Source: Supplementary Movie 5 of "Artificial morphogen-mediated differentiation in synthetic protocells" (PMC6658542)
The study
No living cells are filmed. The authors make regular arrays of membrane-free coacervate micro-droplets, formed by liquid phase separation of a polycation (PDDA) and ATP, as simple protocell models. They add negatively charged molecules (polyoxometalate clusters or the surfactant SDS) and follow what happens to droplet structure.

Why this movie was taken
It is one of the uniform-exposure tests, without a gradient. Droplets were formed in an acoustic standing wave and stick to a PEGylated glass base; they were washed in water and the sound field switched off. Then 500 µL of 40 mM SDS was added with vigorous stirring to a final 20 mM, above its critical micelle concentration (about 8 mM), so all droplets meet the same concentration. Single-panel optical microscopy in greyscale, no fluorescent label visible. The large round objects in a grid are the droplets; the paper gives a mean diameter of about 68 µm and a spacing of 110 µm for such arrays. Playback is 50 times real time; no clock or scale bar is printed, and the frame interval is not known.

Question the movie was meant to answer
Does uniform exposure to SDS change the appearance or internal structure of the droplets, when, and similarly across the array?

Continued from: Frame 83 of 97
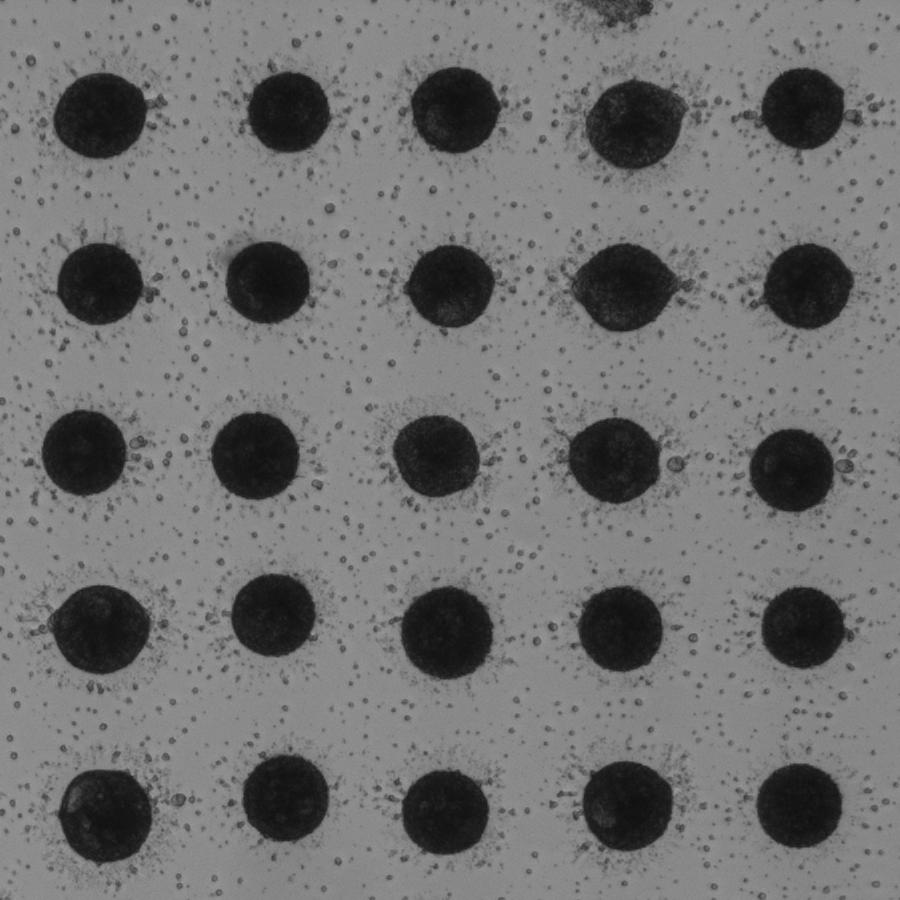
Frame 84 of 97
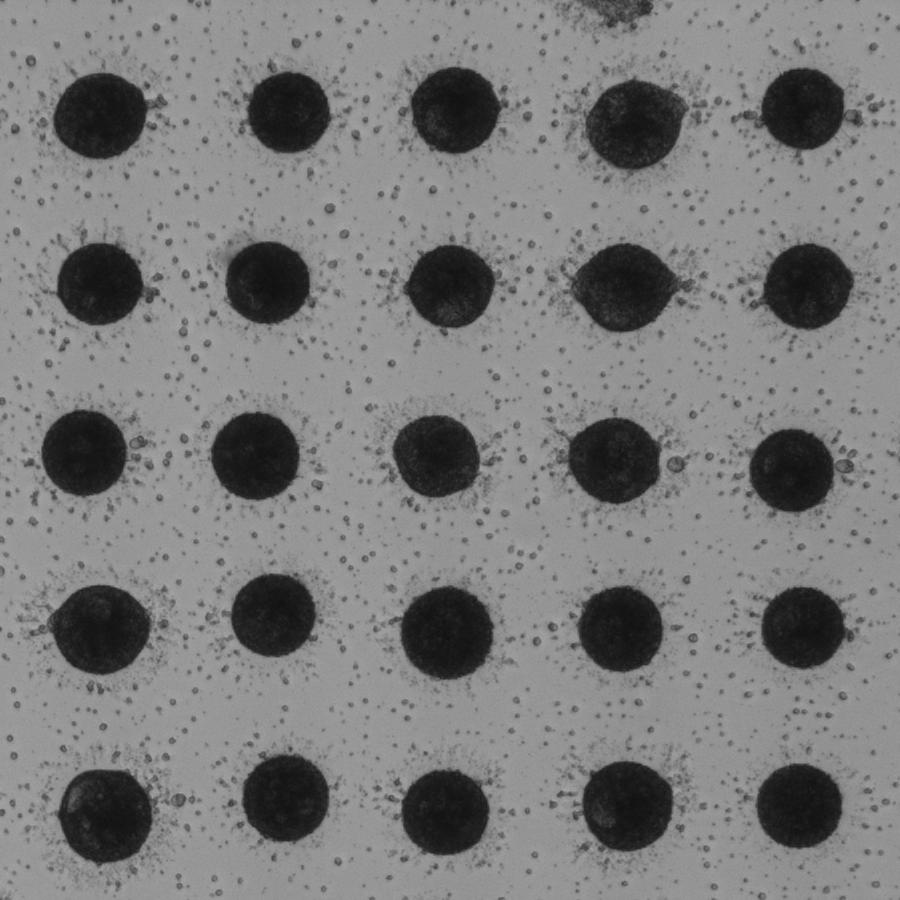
The droplets do not visibly change over this single-frame step. All 25 stay dark, with nearly the same diameters and the same pointed outlines on the fourth droplets of the top two rows. The paler patches in the lower-left droplet and the fourth of the bottom row also persist. The surrounding water brightens slightly everywhere, so this is a change in illumination or exposure and not material dissolving or the droplets clearing.

With the last droplets converted, the array appears to have reached a plateau in opacity, as expected if most of the accessible PDDA is now bound to dodecyl sulfate. One frame cannot show whether size has settled too, and those converted last were still widening just before it. The retained points and patches probably mean that the complex is too stiff or viscous for interfacial tension to round it quickly, although pinning to the glass could also hold the outlines. The fringe of fine particles around each droplet stays in place too, so it is probably attached to the glass or the droplet edge and not streaming away.

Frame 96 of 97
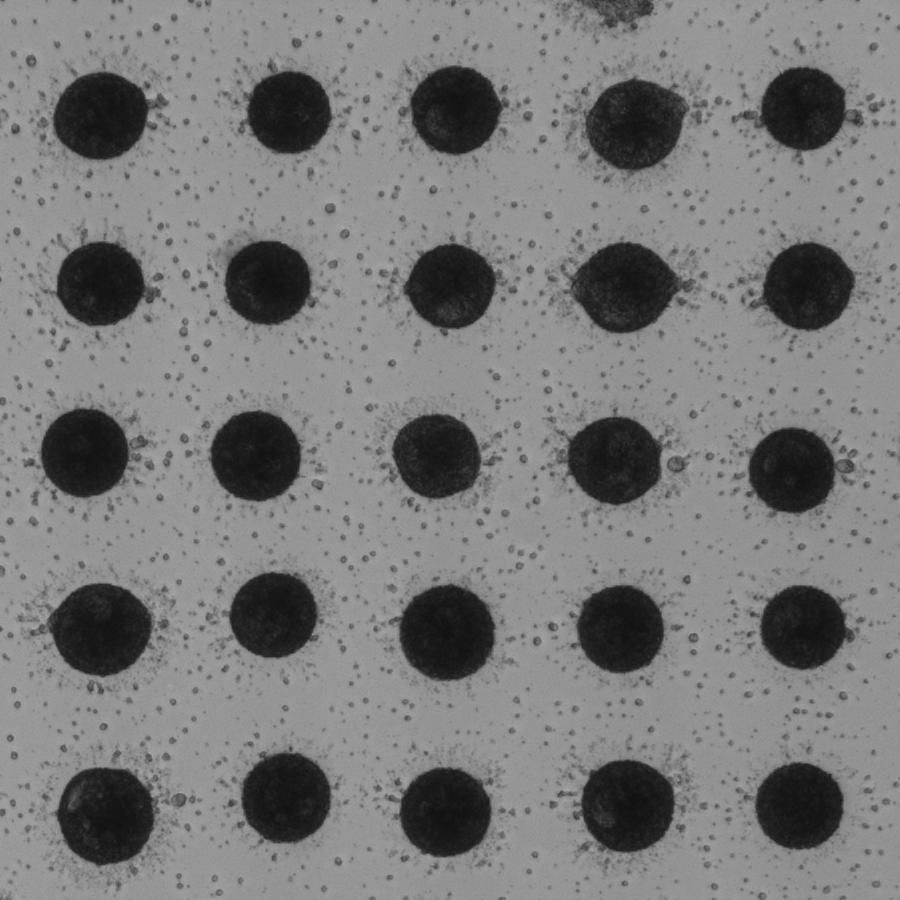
The converted droplets keep swelling or spreading slowly, with no new internal stage. All 25 outlines widen gradually, by about 1 to 4 percent, including the first two droplets of the third row and the second and last of the bottom row. Neighbouring satellites hold their positions, so this is not a change of magnification. It includes droplets that darkened long before, so expansion is not confined to the transition, though those converted last tend to widen most.

Water drawn in by excess charge from bound dodecyl sulfate and its counterions could explain the creep, as could slow relaxation of the complex onto the glass. In related PDDA/ATP droplets converted to vesicles by polyoxometalate, swelling is attributed to osmotic entry of water [PMC6941959]. The pointed fourth droplets of the top two rows stay pointed, and the lower-left droplet keeps its pale crescent, consistent with a stiff or pinned material.

Under uniform SDS, then, all 25 droplets go from clear to grainy to opaque, at different times and without dissolving. Whether the complex fills them or forms a thick shell remains unresolved in this view.

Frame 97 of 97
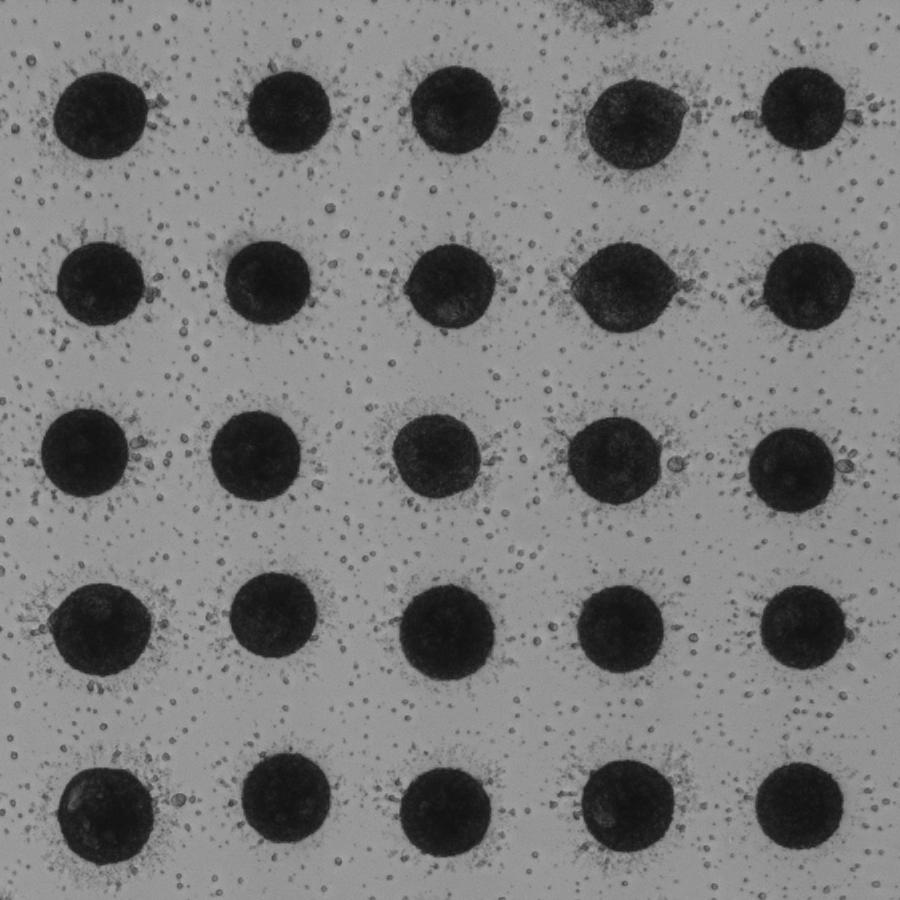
The droplets do not visibly change over this last single-frame step. All 25 keep their size, darkness and outline, the surrounding satellites and fringe particles stay in place, and the slow widening seen earlier is too gradual to test across one frame.

The movie therefore ends with the droplets persisting as dark, discrete bodies, without having dissolved or visibly merged across the array. In 20 mM SDS, the PDDA/dodecyl sulfate complex probably holds together even though ATP has been displaced, but ATP release is not visible here. The end states are similar but not identical: the third droplet of the third row and the pointed fourth droplets of the top two rows remain slightly greyer and mottled, and the lower-left droplet keeps its pale crescent. These probably reflect thinner regions or trapped water-rich pockets. Whether the slow expansion has finished, and whether each droplet is filled or shelled, remains open.

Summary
The protocells are membrane-free PDDA/ATP coacervates, held together by charge pairing and open to dodecyl sulfate, which probably displaces ATP from the polymer. Times are frame numbers; if the 50-fold playback runs at 10 frames per second, each frame is about 5 s.

Through frame 16 all 25 large droplets stay clear, after a probable mixing disturbance near frame 9; a few small satellites turn grey first, and those beside large droplets begin to creep outward. From about frames 20 to 22 grainy centres and round, probably water-rich vacuoles appear, reaching every large droplet by about frame 34. Two vacuoles fuse near frame 36, so some of the interior is still fluid. The grain then spreads to the rims, mostly by frame 52 but later in the bottom row, while most droplets contract slightly. From about frame 54 individual droplets turn nearly opaque, mostly over five to ten frames, the last by about frame 81. They widen as they do so and creep outward by a few percent up to frame 96. None dissolves.

The likely process is conversion of liquid coacervate into a fine, scattering, stiffer PDDA/dodecyl sulfate complex, but composition is not measured. SDS is reported to turn such droplets into vesicles [PMC9910039], so a membrane-bounded end state is plausible.

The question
Uniform SDS clearly changes appearance, and the movie answers that part well. All 25 droplets are clear in frame 16, differently textured in frame 52, and dark in frames 83 and 97. The sequence is shared, but not synchronous: grain begins about frames 20 to 31 and opacity about frames 54 to 81. The order is partly preserved: the right side leads, the left column trails, and larger droplets tend to be later. Pale patches and pointed outlines also make end states similar, not identical.

The internal structure is answered only partly. Frames 28 to 52 show vacuoles and a central mass, but opacity then hides the inside, so a filled complex and a thick shell cannot be told apart. This movie has no SDS-free control, but in the same study's one-sided SDS gradient movie droplets near the source darken while those farthest away stay clear, which supports SDS as the cause.

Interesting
1. Most droplets contract before expanding. By frame 52 most are about 2 to 6 percent narrower than in frame 16, and by frame 97 all 25 are wider than at the start, typically by 8 to 10 percent. The fourth droplet of the top row bulges throughout instead. It could mean water and ATP loss, then swelling by excess bound surfactant. I am confident of the swelling in outline and moderately of the contraction, since changing contrast alters apparent edges; confocal z-stacks with labelled ATP would separate volume from flattening.

2. Satellites move away from the large droplets. The drift is absent before mixing, just detectable by frame 15, clear from frame 17 and fades with distance; a fringe of fine particles then builds up by frame 52. The direction argues against loose material being pulled in. It favours outward flow or a solute gradient, perhaps with escaping PDDA forming complex outside. I am confident of the motion, not its cause; labelled PDDA and tracer beads would separate these.

3. Early grain tends to predict early opacity (rank correlation about 0.5), though two droplets whose rims filled early, the second of the top two rows, lagged. Late converters darken slowly, then quickly. Uneven SDS supply plus size-dependent loading could set the order, with cooperative binding sharpening the last step. Size and position are partly confounded here; vary SDS across its critical micelle concentration in arrays with randomised droplet sizes.

